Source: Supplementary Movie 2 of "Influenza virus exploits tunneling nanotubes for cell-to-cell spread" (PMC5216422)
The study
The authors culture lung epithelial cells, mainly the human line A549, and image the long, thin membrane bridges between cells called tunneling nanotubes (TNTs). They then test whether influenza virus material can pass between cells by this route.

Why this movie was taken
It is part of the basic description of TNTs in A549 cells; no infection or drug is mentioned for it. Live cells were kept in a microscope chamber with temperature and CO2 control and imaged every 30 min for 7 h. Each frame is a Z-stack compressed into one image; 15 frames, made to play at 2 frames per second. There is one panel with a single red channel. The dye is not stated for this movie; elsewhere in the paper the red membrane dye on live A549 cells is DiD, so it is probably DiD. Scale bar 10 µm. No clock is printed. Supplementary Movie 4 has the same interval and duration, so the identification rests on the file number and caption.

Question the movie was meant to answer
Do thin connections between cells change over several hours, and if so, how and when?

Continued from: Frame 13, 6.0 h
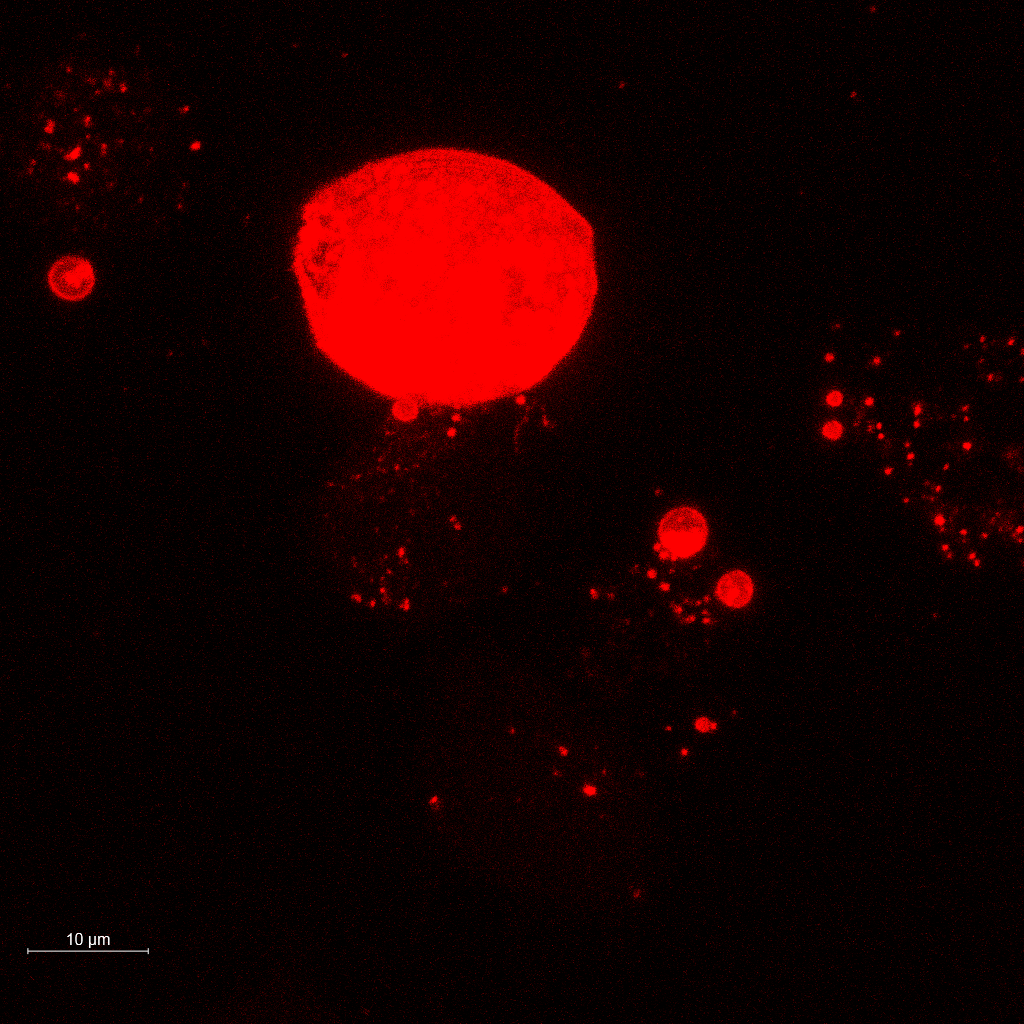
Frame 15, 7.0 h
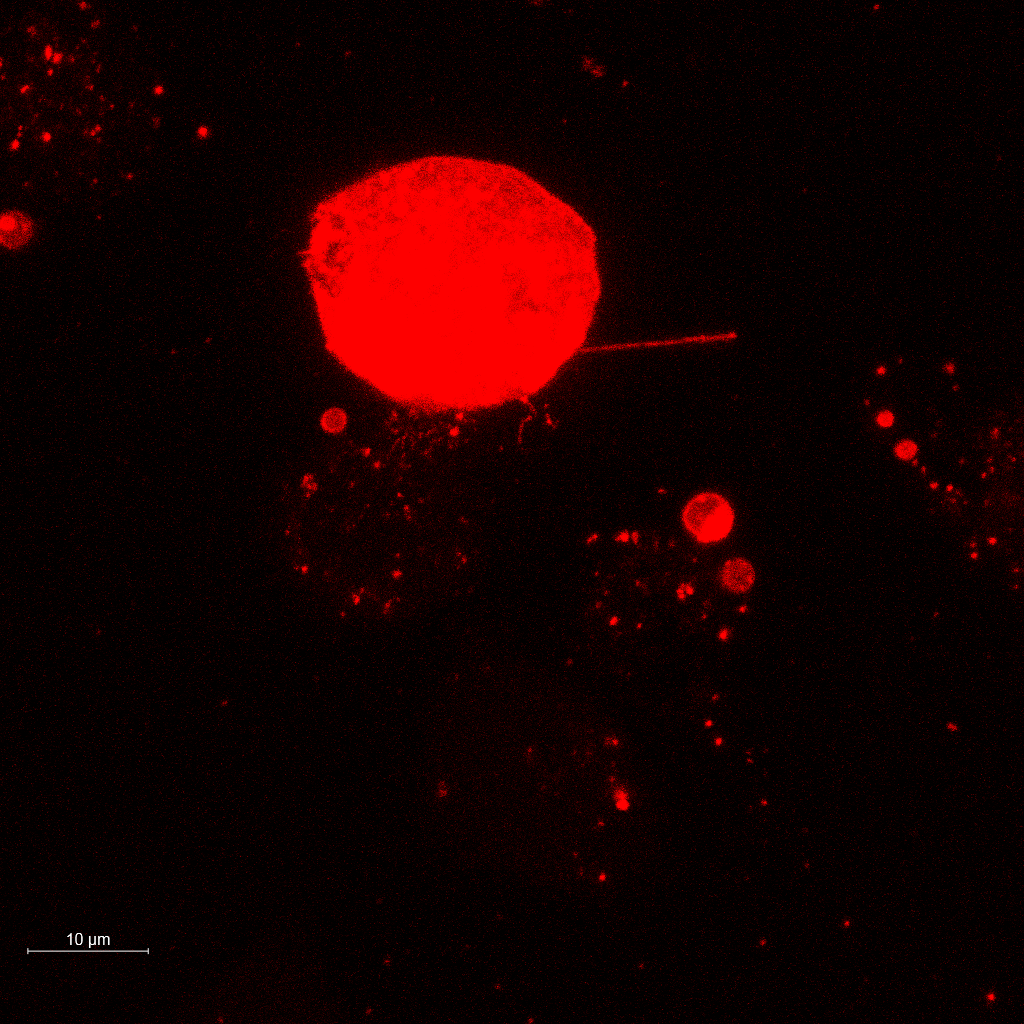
The bright cell has put out another long, straight process within one interval. It was absent at 6.5 h and is about 13 µm long at 7.0 h, so its average extension was at least 0.4 µm/min. The gap was already wide and the neighbour of the lost pair was moving away with its two remnants, so actin-driven, filopodium-like protrusion is likelier than a newly drawn tether. In the paper's two-label version of this field, the tip ends about 11 µm short of that neighbour's main outline, though near faint membrane strands the neighbour trails. Unless it touches those strands, this is a candidate TNT precursor, not a link.

Both remnants now lie at least 2 µm inside that neighbour's outline, whereas one or both were at its edge earlier. This fits uptake, although in a projection they could be resting on top.

The bright cell stays bleb-free at about 24 by 21 µm, with short spikes on its opposite side, consistent with working actin and recovery.

At the nearest neighbour, the forked strand remains fixed, but the rounded body has moved about 6 µm away since 6.0 h; it is probably a resealed vesicle. Fine threads and beads are sharp again, but at the same fixed sites, so they are remaining retraction fibres back in focus rather than clear new deposition.

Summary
A549 cells extend thin membrane processes that can reach neighbours, supported in other work by F-actin. Here one heavily labelled cell repeatedly made and lost them. At 0.0 h it carried four processes about 9–12 µm long; all were gone by 1.0 h, leaving labelled bodies beside neighbours. The cell then blebbed, with one bleb about 12 µm across at 2.0 h that was gone by 2.5 h, but broad organelle-poor bulges kept changing flanks, peaked at 4.5–5.5 h and subsided by 6.0 h. One pressed on the first neighbour at 4.5 h; when the cells parted, a body about 4 µm wide stayed with that neighbour. Recovery and renewed protrusion argue against rapid death, so reversible stress or mitotic blebbing fits better. From 3.5 h a branched network appeared at the contact with the nearest neighbour, dense by 4.5–5.0 h and thinner by 6.0 h. Its threads stayed fixed while both cells moved, so they are probably retraction fibres on the substrate. A straight process 17–20 µm long met the other neighbour's edge at 4.0–4.5 h and was gone at 5.0 h. At 7.0 h a new one, about 13 µm long, pointed the same way but stopped about 11 µm short of that neighbour's main outline.

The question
Thin connections do change over hours, but the movie answers only partly. Loss is clear between 0.0 and 1.0 h, and a process that appeared by 4.0 h and vanished by 5.0 h was visible for at least 0.5 h and less than 1.5 h; in micropatterned CAD cells the median nanotube duration was about 34 min (PMC10711657). The 6.5 and 7.0 h frames show another appearing within one interval. The 0.5 h frame suggests breakage of the first pair; the later loss could be breakage, retraction or thinning below detection, and light damage is possible. Protrusion probably made both later processes, since no strand crossed the gap beforehand. The paper's two-label version of this field supports contact at 0.0 h and at 4.0–4.5 h, but fusion and open channels remain unproven. The 30 min interval hides the steps, and one cell cannot give typical lifetimes.

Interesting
1. The bright cell sent processes from the same flank toward the same neighbour at 0.0, 4.0–4.5 and 7.0 h. This could reflect a guidance cue, stable polarity or chance; low confidence. Track many cells with labelled actin and neighbour membranes, and compare directions with random expectation.

2. The two bodies left by the first pair stayed at that neighbour's edge for hours, moved with it and lay inside its outline by 7.0 h, so broken processes might hand over membrane without an open channel. Moderate confidence: tracking crosses 30 min gaps and a projection cannot separate uptake from bodies lying on top. Faster imaging with full Z-stacks and a pH-sensitive donor-membrane label would test this.

3. The branched network is fixed to the substrate, which favours retraction fibres with good confidence; some beads could be migrasomes, which reach 0.5–3 µm on such fibres (PMC9817827), with low confidence. The larger round bodies are probably shed blebs. Adhesion and TSPAN4 markers, integrin blocking and lower light dose would test this, and the last would show whether imaging caused the blebbing.

